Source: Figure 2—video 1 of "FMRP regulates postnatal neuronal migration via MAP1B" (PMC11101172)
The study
The authors use live imaging of acute brain slices from young postnatal mice to study how neurons migrate along the rostral migratory stream (RMS), the path from the ventricular/subventricular zone to the olfactory bulb, and what the RNA-binding protein FMRP does in this. They compare control and Fmr1-null mice.

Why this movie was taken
It is the control recording. Pups were electroporated in the brain ventricle at postnatal day 2 with a GFP plasmid, so only a subset of the neurons is labelled (green, filling the cell); unlabelled neighbours are not visible. Sagittal slices, 250 µm thick, were cut at P6 to P10 and kept at 32°C under a confocal or two-photon microscope. Single panel, one channel. The methods give one image every 3 min for 2–3 h; the printed clock runs from 0 to 132 min. Scale bar 50 µm. A white arrow is drawn in the first frame; its meaning is not stated in the caption.

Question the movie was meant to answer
How do individual labelled neurons in the control RMS behave over time, in position, direction and shape?

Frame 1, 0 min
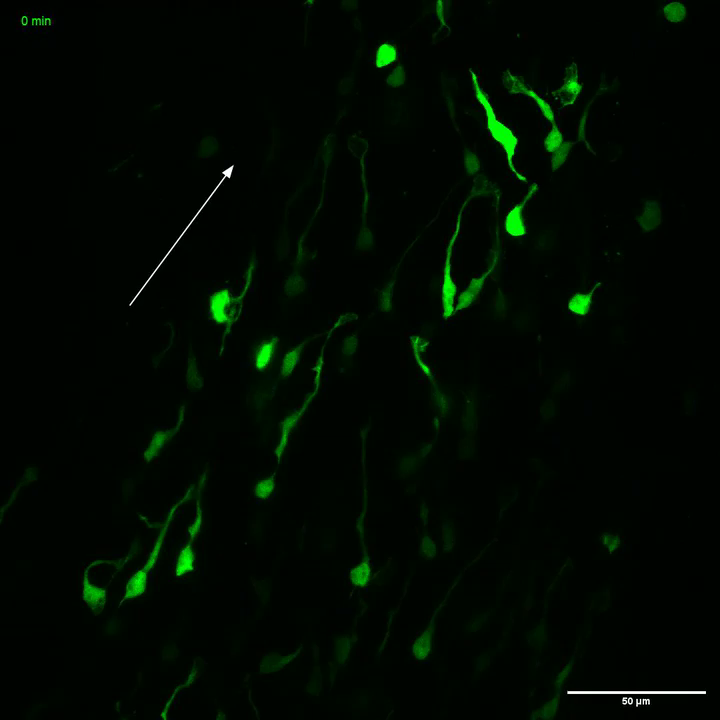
These are young neurons born in the ventricular/subventricular zone, where the electroporated GFP entered their progenitors, and they are now travelling through the RMS toward the olfactory bulb. In the adult such neurons migrate in chains inside tubes of astrocytes, but in the first postnatal week this glial tube has not yet formed (PMC9910579), so contacts between neurons and with immature glia may matter more here. In other studies each cycle is saltatory: the leading process explores and extends, the centrosome and Golgi move into a swelling ahead of the nucleus, then microtubules and actomyosin contraction at the rear bring the nucleus forward (PMC7838331). This control recording will show the normal rhythm of steps and pauses, and how steadily cells hold direction, against which loss of FMRP, a regulator of mRNA translation and transport, can be judged.

At the start, most labelled neurons are already polarised, with a compact soma behind a single leading process, often about 30–60 µm long. Most processes point roughly along the arrow, which probably marks the route toward the bulb. Several end in broad, thin growth cones, consistent with active exploration. One cell has a thickening ahead of its soma, joined by a narrow neck, possibly a swelling awaiting the nucleus. Others have short, curved or branched processes, or taper at both ends, so the cells appear to be out of step with each other. Actual movement cannot be judged yet.

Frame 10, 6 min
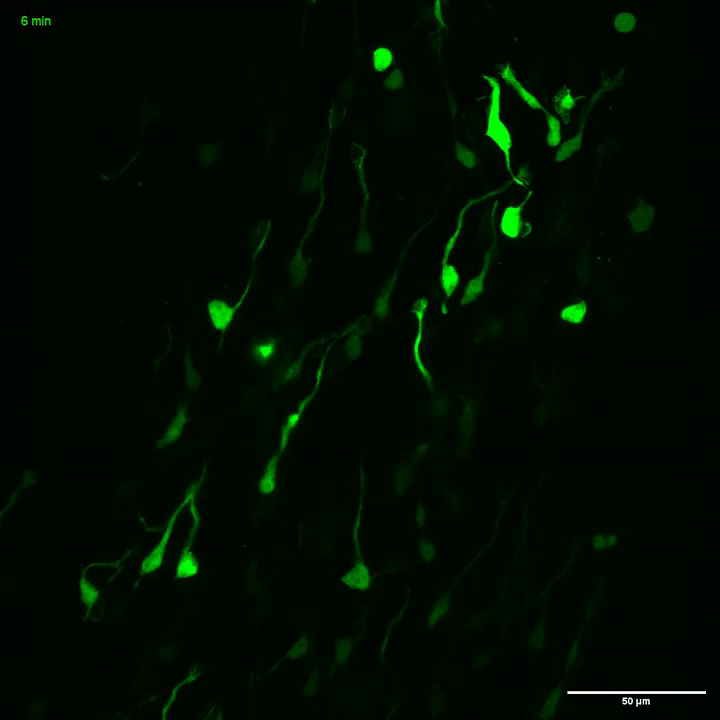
Saltatory migration is now under way, and the neurons are clearly in different phases of the cycle. In the lower part of the stream, three somata advance about 8–13 µm along the arrow, while neighbours a cell length away barely move, so the steps are timed within each cell rather than by the tissue sliding.

Elsewhere leading processes advance with little soma displacement. One cell of the central pair pushes its tip forward about 15 µm while its soma compacts, leaving a small bead of cytoplasm behind. This suggests rear contraction and retraction of a trailing process, probably driven by actomyosin. A nearby growth cone advances about 14 µm and narrows from a splayed form.

In the cell with the forward swelling, the narrow neck has widened and the soma now tapers into the process. This fits the nucleus beginning to enter the swelling, though neither nucleus nor centrosome is labelled.

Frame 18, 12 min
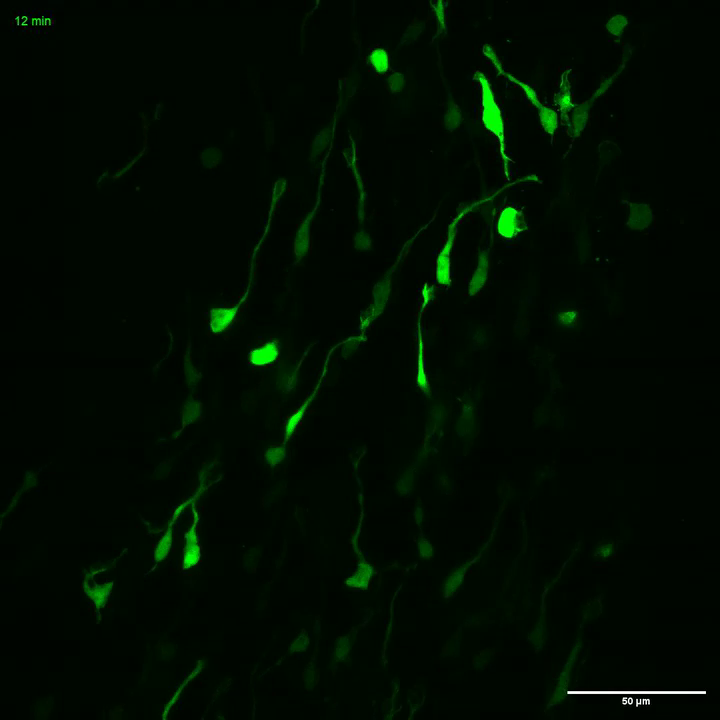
Process growth and soma movement are now clearly separate phases. In the cell with the forward swelling, the soma moves about 10 µm toward the nearly stationary swelling within 3 min, then pauses, and a narrow neck still joins them. This corrects the last note: the nucleus has probably closed in on the swelling without entering it. The soma also dims as the swelling stays bright, perhaps because cytoplasm shifts forward or the soma leaves the focal plane.

Another neuron's soma waits until 9 min, then jumps about 10 µm along its process. By contrast, the left-hand cell with the thick soma extends its leading process about 15 µm while the soma stays put, as expected if tip growth and nuclear pulling are driven separately.

In the central pair, the bright cell draws in the bead at its rear and ends bluntly, so the bead belonged to a retracting trailing process and was not shed. Rear contraction probably helped withdraw it.

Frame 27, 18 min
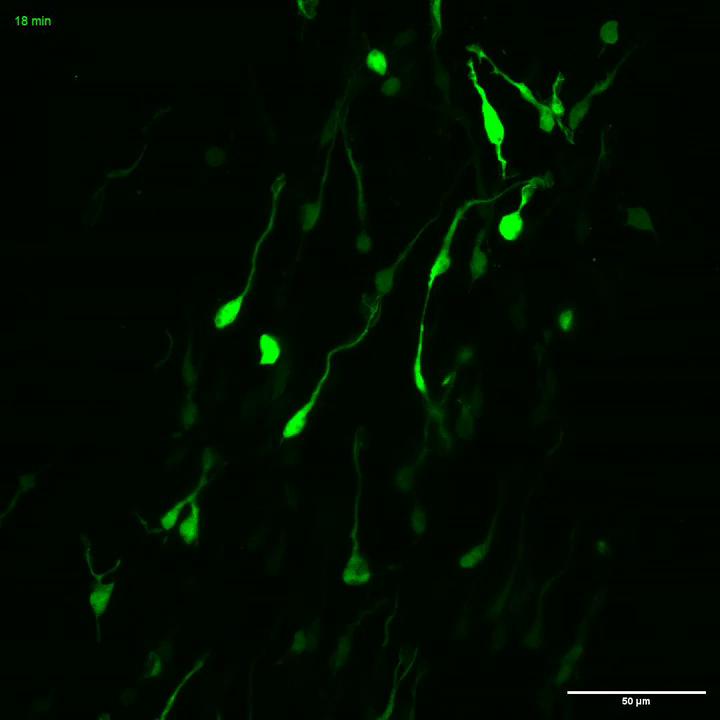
Nucleokinesis finishes in the cell with the forward swelling. By 15 min its soma has stretched through the neck, and by 18 min soma and swelling form one oval body where the swelling had been. The cell's rear has advanced about 14 µm toward a nearly fixed target, probably with the nucleus drawn along microtubules and pushed from behind by actomyosin. Its growth cone also advances, splaying against the rear of the neuron ahead, a contact consistent with chain migration.

The right-hand cell of the lower-left pair runs a faster version: a thickening stands ahead of its soma at 15 min, and the two merge 3 min later.

Polarity is being remodelled as well. A bright, rounded cell turns a ragged side protrusion into a leading process over 10 µm long, without its soma moving. A lower neuron loses its side branch while its main process extends, perhaps reinforcing one direction. The branched cell at lower left keeps two competing processes and barely moves.

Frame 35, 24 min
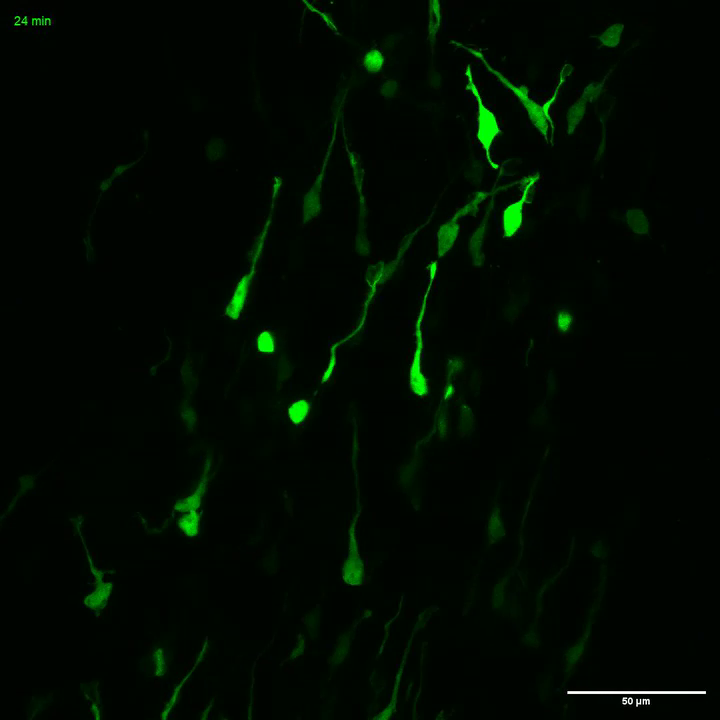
A second migration cycle begins in the neuron that had just completed nucleokinesis. Its soma rounds up and advances only about 4 µm, while a bulge that starts at its front at 21 min stands well ahead by 24 min, linked by a barely visible neck. In other studies such a swelling carries the centrosome and Golgi, which would give the nucleus its next target.

The left-hand neuron now takes its step: its soma stays back until 21 min, its process base thickens, then the soma jumps about 8 µm towards a nearly fixed tip. Its earlier process growth is thus being converted into soma movement.

In the central pair, the front soma advances about 10 µm while its follower stalls, opening a gap at the follower's tip, so contact does not keep them in step.

The branched lower-left neuron withdraws one branch and its trailing process as the remaining process extends. This resolves the competition into one direction, probably through selective cytoskeletal stabilisation.

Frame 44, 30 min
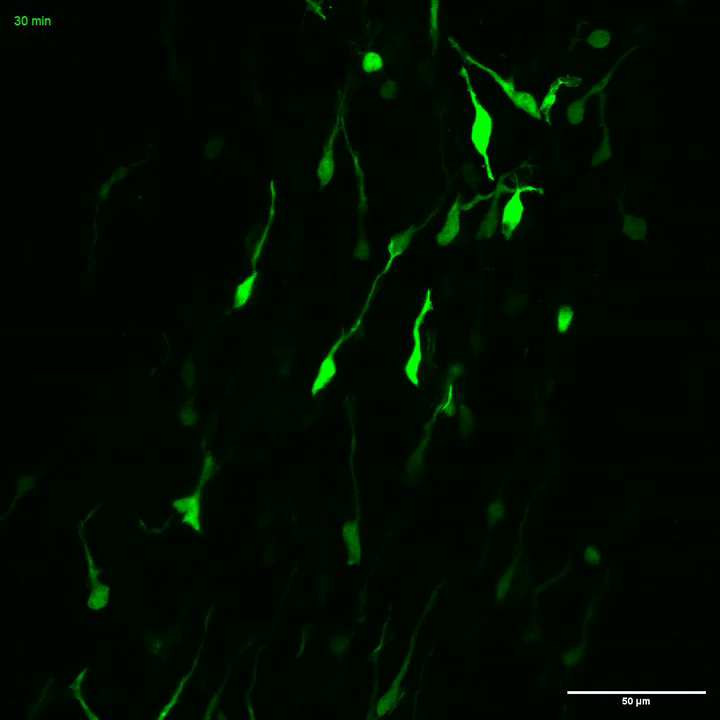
The neuron that restarted its cycle completes a second nucleokinesis about 12 min after the first. Its soma hardly moves by 27 min, while the neck fills and the swelling thins. By 30 min the soma has advanced about 15 µm to where the swelling stood, with a tapered rear. Microtubule pulling and rear actomyosin contraction probably combine in this fast step. Its growth cone meanwhile advances about 12 µm, still cupping the rear of the neuron ahead as that cell moves too, consistent with migration along a neighbour.

Another neuron, with its soma further toward the bulb, makes a similar pause-then-jump of about 12 µm in the last 3 min. Its neighbour, whose process converges on the same route, stays put, again suggesting cell-intrinsic timing.

The stalled follower of the central pair instead withdraws its tip about 10 µm as its soma creeps forward. Losing contact with its leader may have destabilised the process, though ordinary growth-cone retraction would look the same.

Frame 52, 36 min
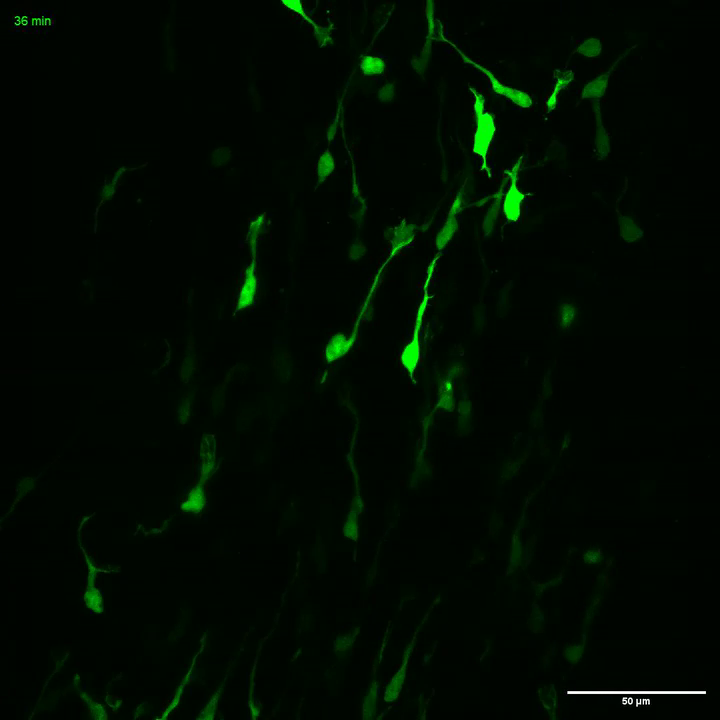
The neurons are now resetting between steps, remodelling both ends. The neuron that completed two nucleokineses creeps another 10 µm without a clear new swelling, and its rear thins into a trailing strand ending in a small bead, probably as actomyosin rounds the soma. Its growth cone spreads into a ragged fan where the rear of the neuron ahead had been.

The cell that jumped by 30 min now pauses, and between 33 and 36 min a swelling appears about 14 µm ahead on a narrow neck, probably the next target for its nucleus. A neuron nearer the bulb waits until 33 min, then steps about 11 µm.

Process tips both lose and regain ground. The stalled bright follower re-extends about 13 µm, nearly reaching the rear of its leader; its earlier withdrawal was therefore temporary, and contact was not needed for regrowth. The left-hand neuron retracts its tip by a similar amount into a broad cone. A lower-left neuron sprouts a 9 µm side branch, reopening its choice of direction.

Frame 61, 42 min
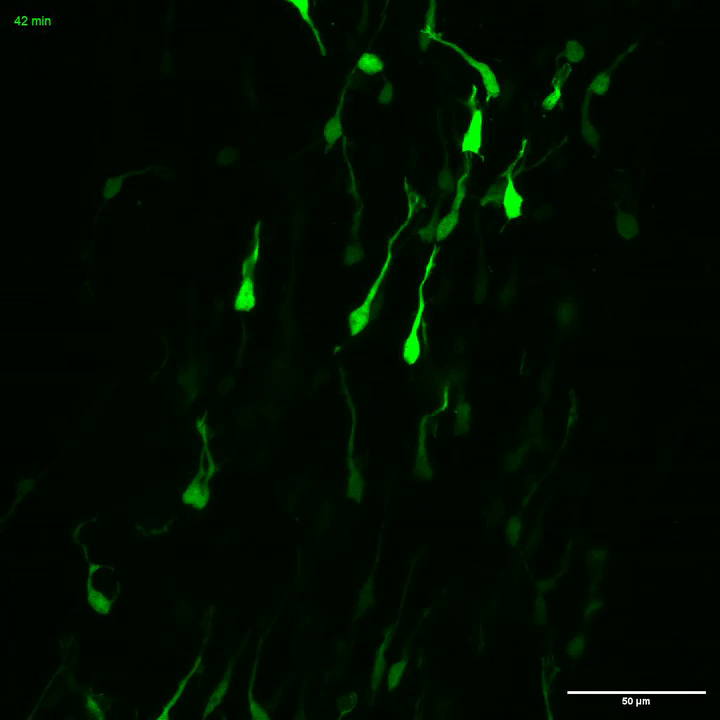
The swelling that formed ahead of the paused neuron by 36 min proves to be its next landing site. Its soma stays back until 39 min, then moves about 13 µm and merges with the swelling by 42 min. This fits the nucleus being pulled toward a centrosome-containing swelling, although neither is labelled.

The neuron that made two earlier steps instead glides, covering about 7 and then 5 µm with no distinct swelling, while its trailing bead follows. Nuclear pulling can thus look nearly continuous at 3-min sampling. Its broad growth cone collapses to a narrow tip that extends past its former position, probably a switch from exploring to growing.

The bright follower loses and regains its tip within 6 min and resorbs its tail, with little soma advance. Its dimmer leader extends a process to the rear of the bright neuron ahead, a possible chain contact. At lower left, the new side branch curls back beside a stationary soma, so direction remains unresolved there.

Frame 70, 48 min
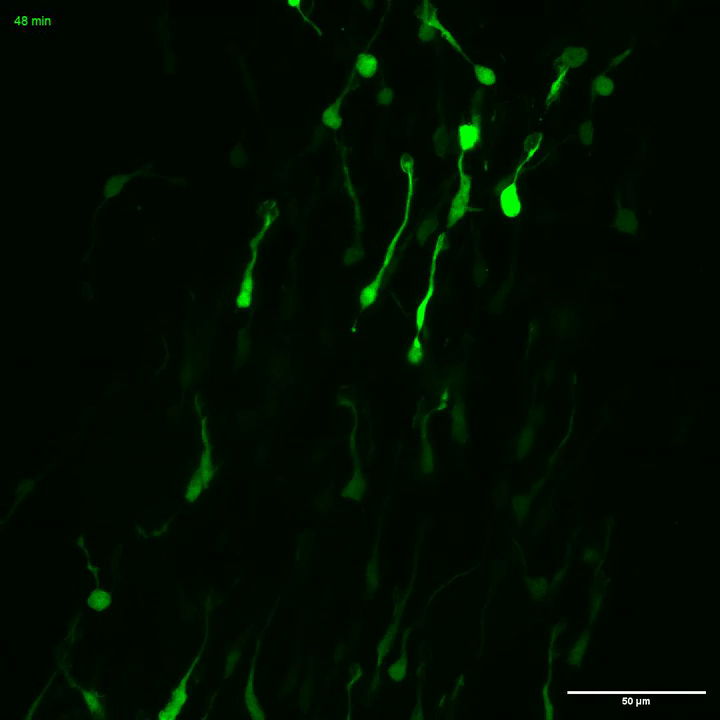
The bright follower of the central pair, stalled for several cycles, now prepares a step. Its process base thickens by 45 min. By 48 min a swelling stands about 14 µm ahead of the nearly stationary soma, joined by a narrow neck. The soma dims as the swelling brightens, probably as cytoplasm moves forward, although a focal shift could contribute. At 45 min its growth cone forms a cup against the rear of its leader, a contact consistent with chain migration. The leader itself advances about 9 µm and sprouts a short side branch.

The gliding neuron covers another 10 µm, trailing its bead. Its growth cone rounds into a broad club at 45 min and then narrows. The left-hand neuron re-extends its tip about 8 µm and spreads its cone, so its earlier withdrawal was temporary too.

The lower-left neuron withdraws its curled side branch between 45 and 48 min and rounds up without advancing. Choosing one process has therefore not yet triggered nucleokinesis.

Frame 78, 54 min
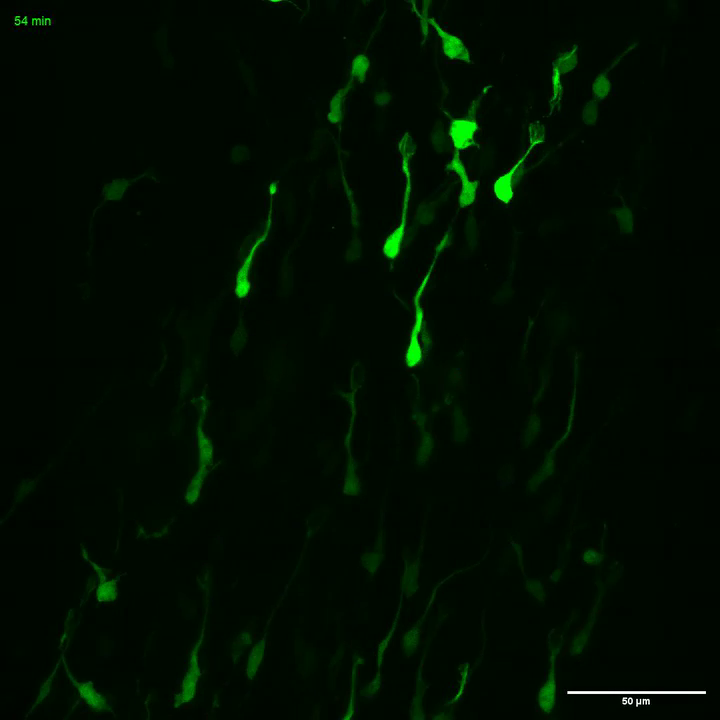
Nuclear movement and swelling formation prove to be separable. The bright follower of the central pair aborts its expected step: by 51 min its swelling has flattened into the process and the neck has filled, yet its soma stays put and brightens. The swelling I took as step preparation was thus not a commitment; its cytoplasm probably flowed back without effective nuclear pulling.

The gliding neuron instead accelerates. Its soma advances about 13 µm by 51 min and 8 µm more by 54 min, absorbing its trailing bead, probably by actomyosin contraction at the rear. Its tip gains less, so the leading process shortens as the soma catches up.

Near the front of the stream, another neuron moves about 15 µm along its own oblique process, so process orientation sets its path. The bright cell behind sprouts spiky protrusions as it pauses. A dimmer process reaches past it toward the vacated site, but it could belong to this cell or to the central-pair leader, whose own process runs up beneath it. That leader loses its side branch.

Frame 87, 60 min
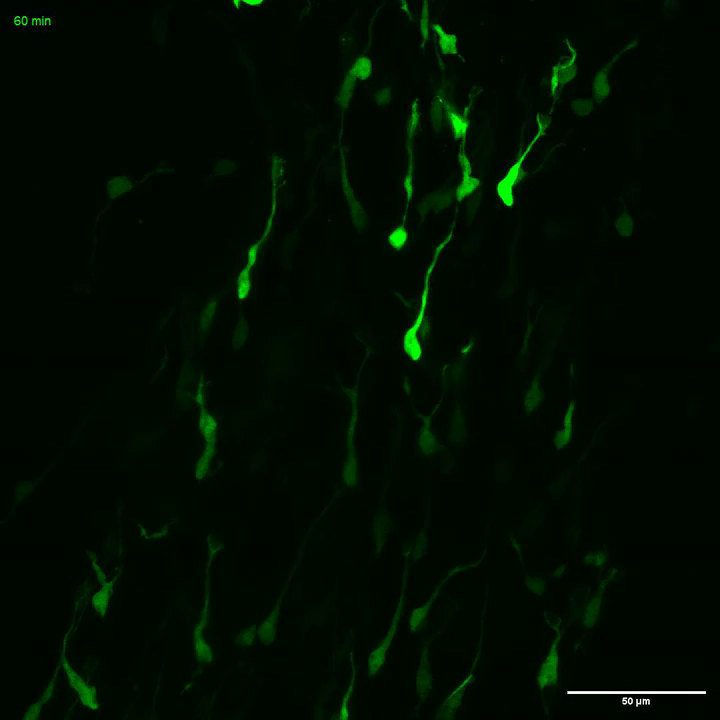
Two of the bright neurons are now in the loading phase, with growth cones and swellings moving ahead while their somata wait. The one beside the central pair advances its tip about 12 µm. Its process base thickens by 57 min, and by 60 min a swelling stands nearly 20 µm ahead of a rounded soma that has moved only about 3 µm, joined by a thin neck. The left-hand neuron opens its compact tip into a fan, extends about 10 µm and also forms a swelling ahead of a stationary soma. Both may be preparing nucleokinesis, though the aborted step shows that this is no guarantee.

The central-pair follower keeps its long process slender, with no new swelling, and gains only a few micrometres.

Several lower neurons convert extension into soma movement, advancing about 8–15 µm while the branched cell at lower left stays put, which argues against slice drift. One follows the bend of its own process about 15 µm, probably as nuclear pulling tracks its microtubules, while its rear is drawn in.

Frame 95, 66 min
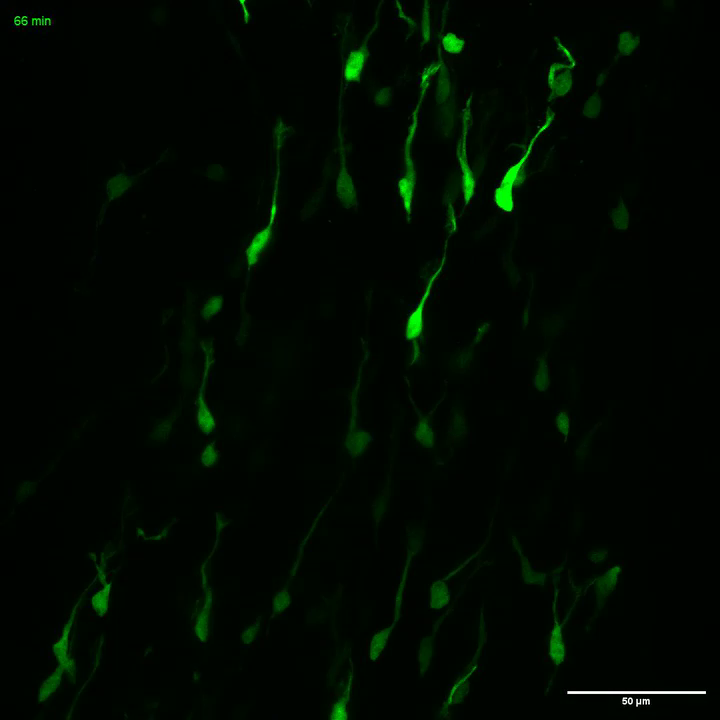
Both loaded neurons now commit, so this time swelling formation does lead to nucleokinesis. The left-hand soma moves first, stretching about 12 µm into its swelling by 63 min and then nearly pausing. Beside the central pair, the other soma elongates and fills its thin neck by 63 min, gaining about 7 µm, then jumps about 12 µm to the old swelling site and leaves a short, tapered tail. Forward pulling probably deforms the nucleus and soma through the neck before rear contraction completes the step. Both tips gain about 13 µm over the 6 min, so process growth can continue during nuclear movement.

The central-pair follower advances about 7 µm without a distinct swelling, trailing a thin rear strand; a swelling is thus neither sufficient nor always visible before movement. Lower neurons step about 10–13 µm, one rounding up after stretching along its bent process, while the branched cells barely move.

Near the front of the stream, the neuron that had moved along its oblique process withdraws its spurs and rounds up, probably resetting its polarity. The bright spiky cell behind it is reduced to a faint blur by 63 min, so it has probably left the focal plane. With it gone, the long process there is seen to belong to the central-pair leader.

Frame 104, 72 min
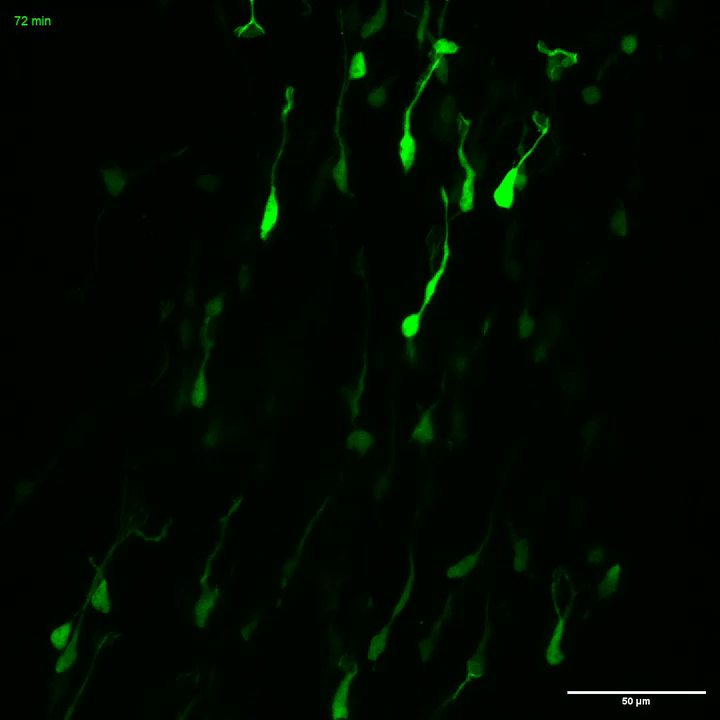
The follower of the central pair reloads after its earlier aborted step. Its tip advances about 8 µm by 69 min, drawing level with its leader's rear, where the leader's thin tail lies against its process. By 72 min a new swelling stands about 15 µm ahead of the stalled soma, which rounds up. Beside it a dim neighbour's cup-shaped cone advances along the same route. A dimmer neuron deeper in the stream also forms a swelling ahead of a resting soma. The outcome is open, since swellings can collapse.

The two neurons that stepped last interval repeat the cycle quickly. Their somata hold until 69 min, then jump about 14 µm (beside the central pair) and 10 µm (left). The first lands where a slight bulge had stood and draws in its tail, probably through microtubule pulling plus rear actomyosin contraction. Its tip now touches the bright neuron ahead, a possible chain contact.

The leader instead shortens its process about 7 µm without advancing. At lower left, one soma moves about 12 µm to lie alongside its nearly stationary neighbour, so a paused neuron need not block those behind.

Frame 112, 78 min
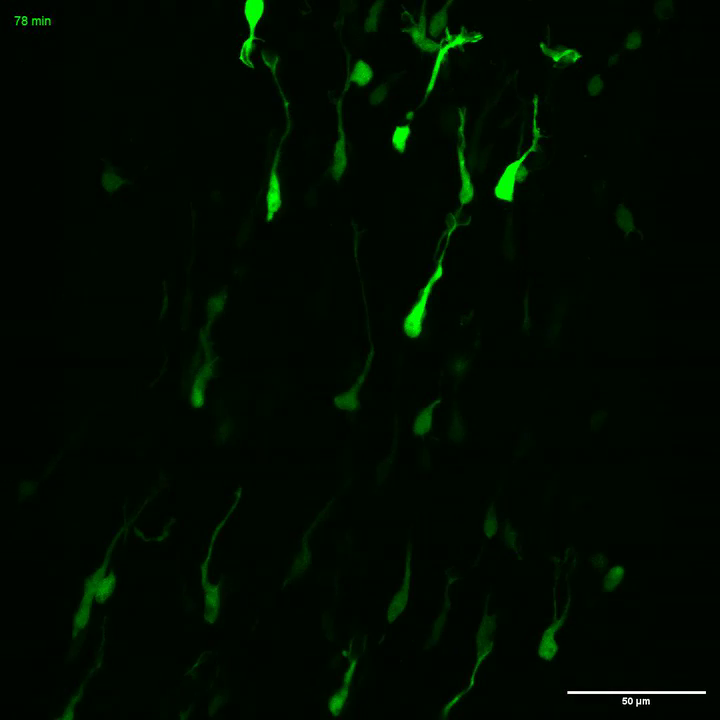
Two neurons loaded at the same time now diverge. The dim neuron deeper in the stream completes nucleokinesis: its soma advances about 15 µm to where the swelling stood, while its tip extends about 11 µm. The central-pair follower instead stalls again. Cytoplasm fills its neck, but its soma hardly moves and its tip draws back about 9 µm. The dim neighbour's cone crosses it beside the leader's rear, so the fork seen there probably belongs to two cells. Nuclear pulling, rather than swelling formation, is probably what fails in the follower.

The neuron beside the pair reloads strongly, fanning its growth cone as cytoplasm fills its distal process, while its soma stays behind a very thin neck carrying a small bead. The neuron it had touched stretches away along its own oblique route and dims, and the cone turns aside instead of following, so that contact was brief.

Near the bulbward end, a bright neuron enters soma-last, its leading process growing about 12 µm against the stream. It meets the left-hand neuron's advancing tip, so direction is set per cell, not imposed by the tissue. A lower neuron glides about 19 µm over both intervals.

